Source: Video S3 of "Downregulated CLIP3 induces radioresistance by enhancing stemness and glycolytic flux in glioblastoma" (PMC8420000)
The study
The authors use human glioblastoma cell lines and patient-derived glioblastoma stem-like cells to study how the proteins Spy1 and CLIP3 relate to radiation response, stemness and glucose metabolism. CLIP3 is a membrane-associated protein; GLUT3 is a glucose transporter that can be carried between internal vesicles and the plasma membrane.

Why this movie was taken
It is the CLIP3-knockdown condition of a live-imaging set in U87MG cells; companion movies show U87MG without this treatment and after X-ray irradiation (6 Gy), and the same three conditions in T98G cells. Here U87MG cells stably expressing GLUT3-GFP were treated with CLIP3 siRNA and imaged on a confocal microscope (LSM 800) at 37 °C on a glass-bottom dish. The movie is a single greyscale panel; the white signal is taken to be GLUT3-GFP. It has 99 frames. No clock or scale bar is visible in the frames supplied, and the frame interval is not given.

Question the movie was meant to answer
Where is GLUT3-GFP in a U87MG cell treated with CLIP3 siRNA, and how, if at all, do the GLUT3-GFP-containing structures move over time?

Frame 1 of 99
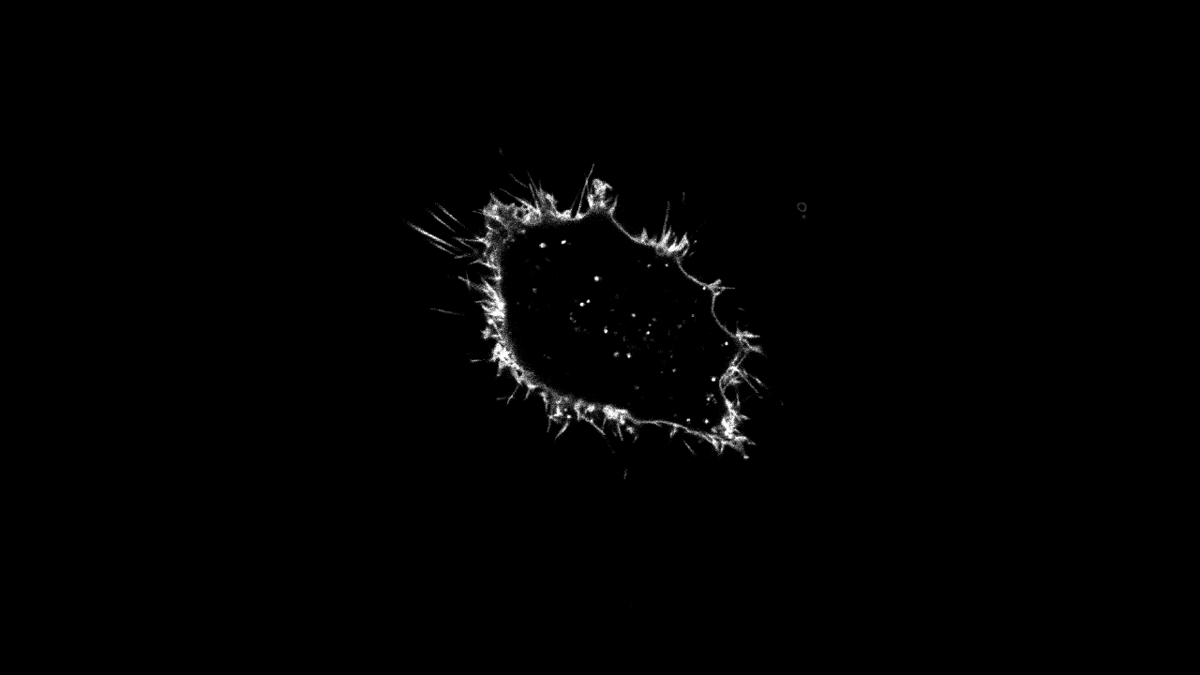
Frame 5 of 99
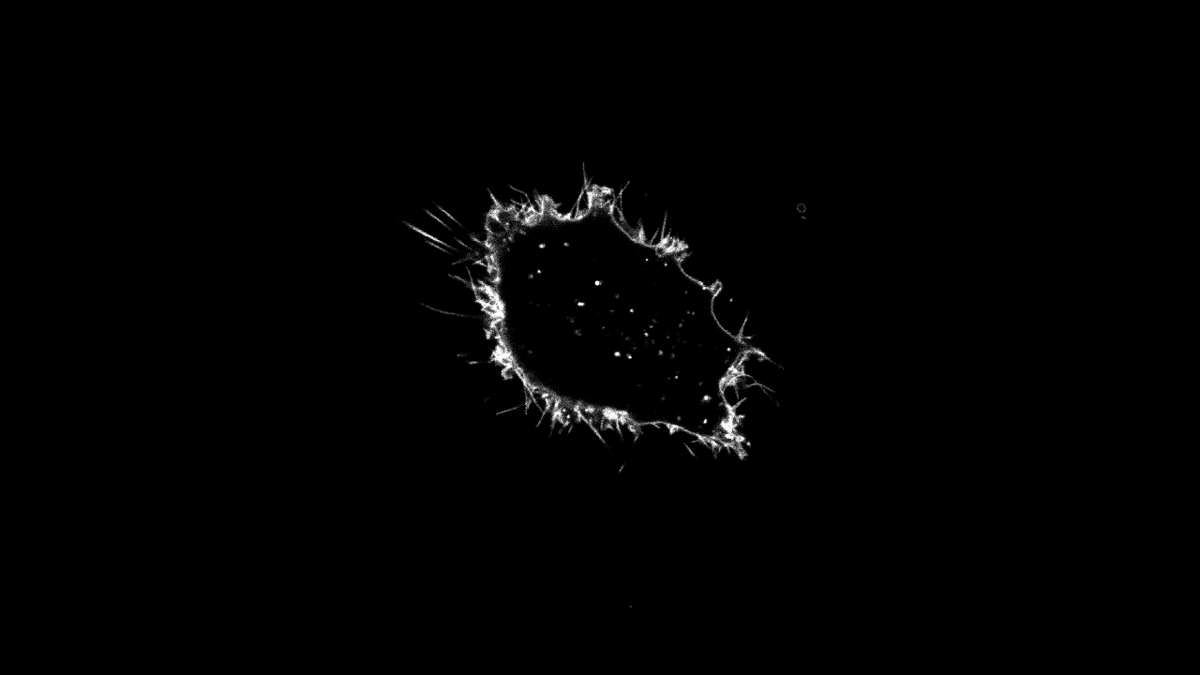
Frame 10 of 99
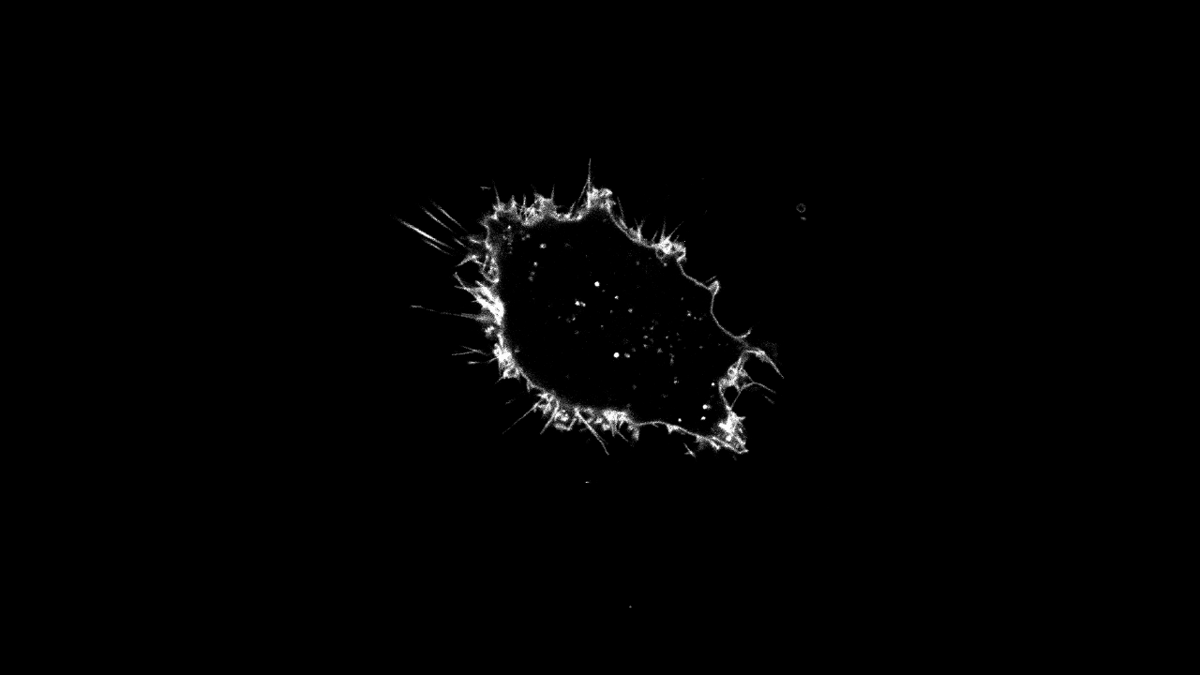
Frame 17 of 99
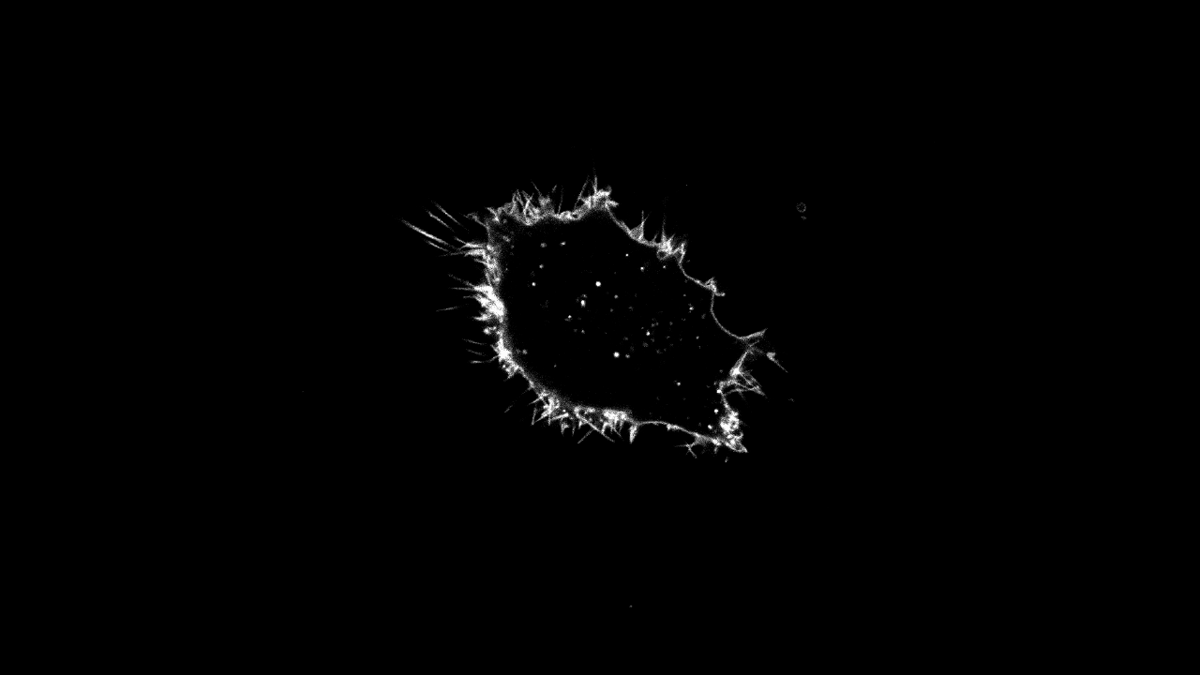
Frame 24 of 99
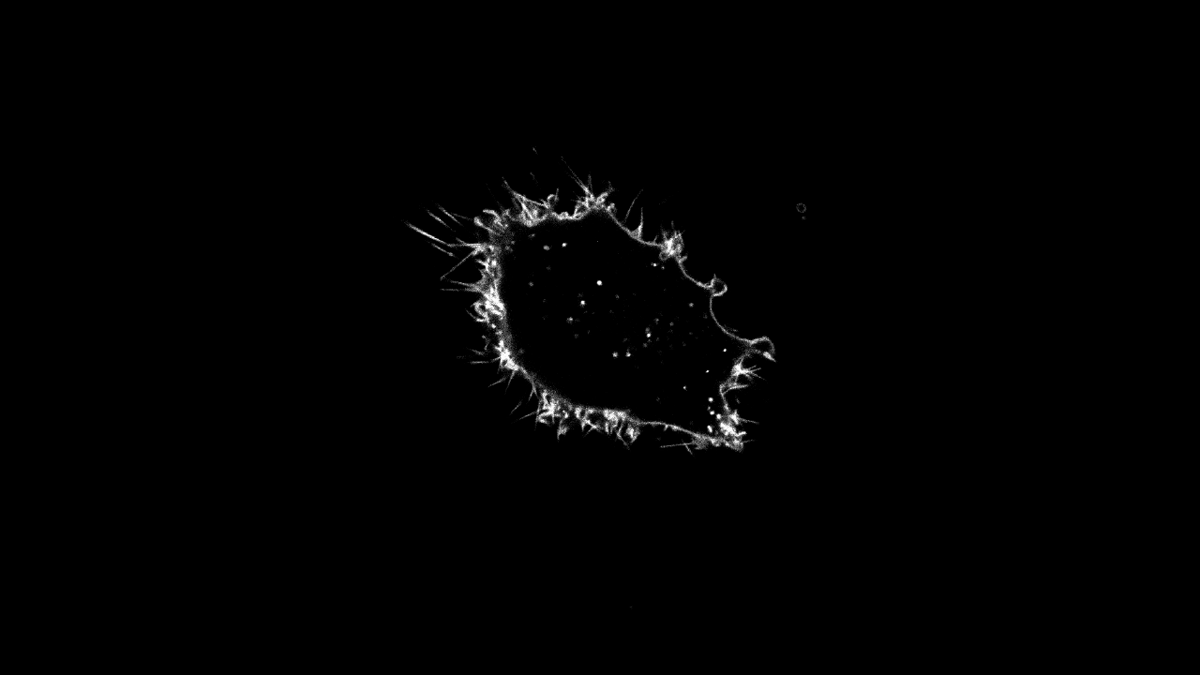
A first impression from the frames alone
A long-stalled, GLUT3-lined cup-like ring parts from the ruffle in one step and then does not mature. Seen: the ring stays joined to the ruffle through frame 49. From frame 50 it is a closed circle separated from the margin by a dark gap, and it keeps nearly the same size, place and GLUT3 outline to frame 99. Known: macropinosomes usually shrink, move inward and lose recycled surface proteins. Inference: this may be a stalled cup that sealed but does not recycle GLUT3 or move centrally. An invagination whose neck left the section is the main alternative. A sealed ring that keeps its transporter would be a long-lived GLUT3 store cut off from the medium.

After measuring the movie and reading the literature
Ring-shaped vesicle leaves cell edge, probably ordinary uptake
In one brain-tumour cell, a small ring carrying the glucose transporter GLUT3 stays against the cell edge for about two and a half minutes, then separates within a few seconds and sits just inside for the remaining two and a half minutes, which fits ordinary engulfment of fluid watched too briefly to call it stalled.

Cells fold surface ruffles around medium and take it in as vacuoles. The first reader saw a GLUT3-lined ring at a ruffle base which parts in one step and then, in their view, fails to mature.

What would settle this, a dextran pulse, a z-stack or a surface quench, is not in the data. The ring itself is real: 1 ring, 1 cell, followed for 99 frames. Its bright bridge to the margin is 65-67 grey levels at frames 48-49, 13 at frame 50 and 6 at frame 52, and stays near zero while measurable. It shifts inward about 3.6 px, while a neighbouring part of the cell shifts 0.2 px or less and sharpness does not step. Separation in the section is therefore not stage movement or a global focus jump.

Some details need amending. The ring shrinks about 17% before it separates and little afterwards. Across the movie its fitted rim dims 16%, like the whole cell (18%) and an extracellular ring (14%). After separation alone, however, mean rim signal falls about 19% and total ring signal about 23%, against about 11% for the controls. Most GLUT3-GFP stays, but slight loss is not excluded, and focus wander limits the measurement.

Figure 4F supplies a clock. It shows another corner of this cell, and its panels match the movie at about 3 s per frame (by eye). The ring is attached for about 150 s and free for about 150 s. Published vacuoles are squeezed near the membrane for about 40 s, then round, and change over further minutes; actin can stay 92-212 s. Contact here is longer than that 40 s phase, but a vacuole free for 150 s need not have moved centrally or shed its proteins. 'Stalled' and 'does not recycle' cannot be concluded. Nor is sealing timed: the rim looks complete by frame 8, and an open neck outside the section is not excluded.

A GLUT3 punctum reaches the inner face at frames 31-33 and makes a bright pole while the ring is a teardrop; the pole weakens unevenly by frame 54. This was seen once. A later contact at frames 77-79 changed nothing lasting, so docking as a cause is only conjecture.

No counterpart was found in 5 companion movies, with a detector that also misses this ring before frame 36, so no CLIP3 effect follows. The passages and figure read do not mention or plot the ring. I commit to an ordinary macropinosome-like vacuole leaving the margin, about 70%. The nearest opened paper is PMC8590015; only the GLUT3 label in this one cell is left as new.

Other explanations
1. Invagination or curled ruffle still open to the medium, its neck leaving the section at frame 50 (about 18%). For: one optical section, and the ring dims and recovers in frames 61-67 and 77-83 as focus would. Against: a round closed contour through 50 frames, an empty gap wherever measured, and no focus step at 49-50. Not excluded.
2. Vacuole sealed before frame 1 that merely touched the ruffle: a version of the leading reading that cannot be separated from sealing at frames 49-50, because the rim is complete with a dark lumen by frame 8.
3. Stalled cup that sealed at frame 50 and is defective in GLUT3 recycling (about 5%). For: long contact, and most rim signal kept. Against: window too short, a possible 5-15% extra loss, and no comparable control ring to show a defect.
4. Ring above or below the cell, or debris (about 5%). For: a free ring of similar size lies outside the cell. Against: the studied ring was continuous with the ruffle in the section.
5. Drift, refocus or spliced frames: rejected.

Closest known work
PMC8590015 (passages read), Phafin2: nearest. Same: new vacuoles next to the plasma membrane, squeezed and irregular, then round; sealing comes first. Differs: actin, Phafin2 and pH-based sealing markers, and no GLUT3 in the passages read. Left as new: only a GLUT3-GFP-labelled example in one U87MG cell, with a long contact time and a punctum meeting the ring.
PMC8236918 (passages read), CYRI-A: cups and vesicles 0.4-2.9 um, CYRI-A stays about 50 s before RAB5A, actin about 92-212 s. Same timescale; other cells and marker.
PMC8325962 (passages read), JIP4: membrane proteins leave macropinosomes by tubules; none resolved here.
PMC8355319 (passages read), lattice light-sheet imaging of ruffle closure and sealing in macrophages; 3D, other probe.
PMC10617774 (passages read): GLUT3 is endosomal and needed for macropinocytosis in macrophages; no live ring imaging in the passages read.
PMC5695913 and PMC6468498 (search results only; not opened): GLUT1 recycling by SNX27 retromer; macropinocytosis in glioblastoma.

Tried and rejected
Focus jump, drift and splice at frames 49-50: rejected. GLUT3 loss beyond bleaching: none by fitted amplitude over the whole movie, but rim mean and total signal after separation fall faster than the controls, so a small loss stays open. Same behaviour in the five companion movies: not found, with a limited detector and only the longest tracks viewed. First detector run printed nothing and was discarded. The wrong box for the extracellular control ring gave no signal twice and was corrected. Punctum contact at frames 76-80: brief, with no lasting change. Scale bar of Fig. 4F unreadable, so no micrometre size.

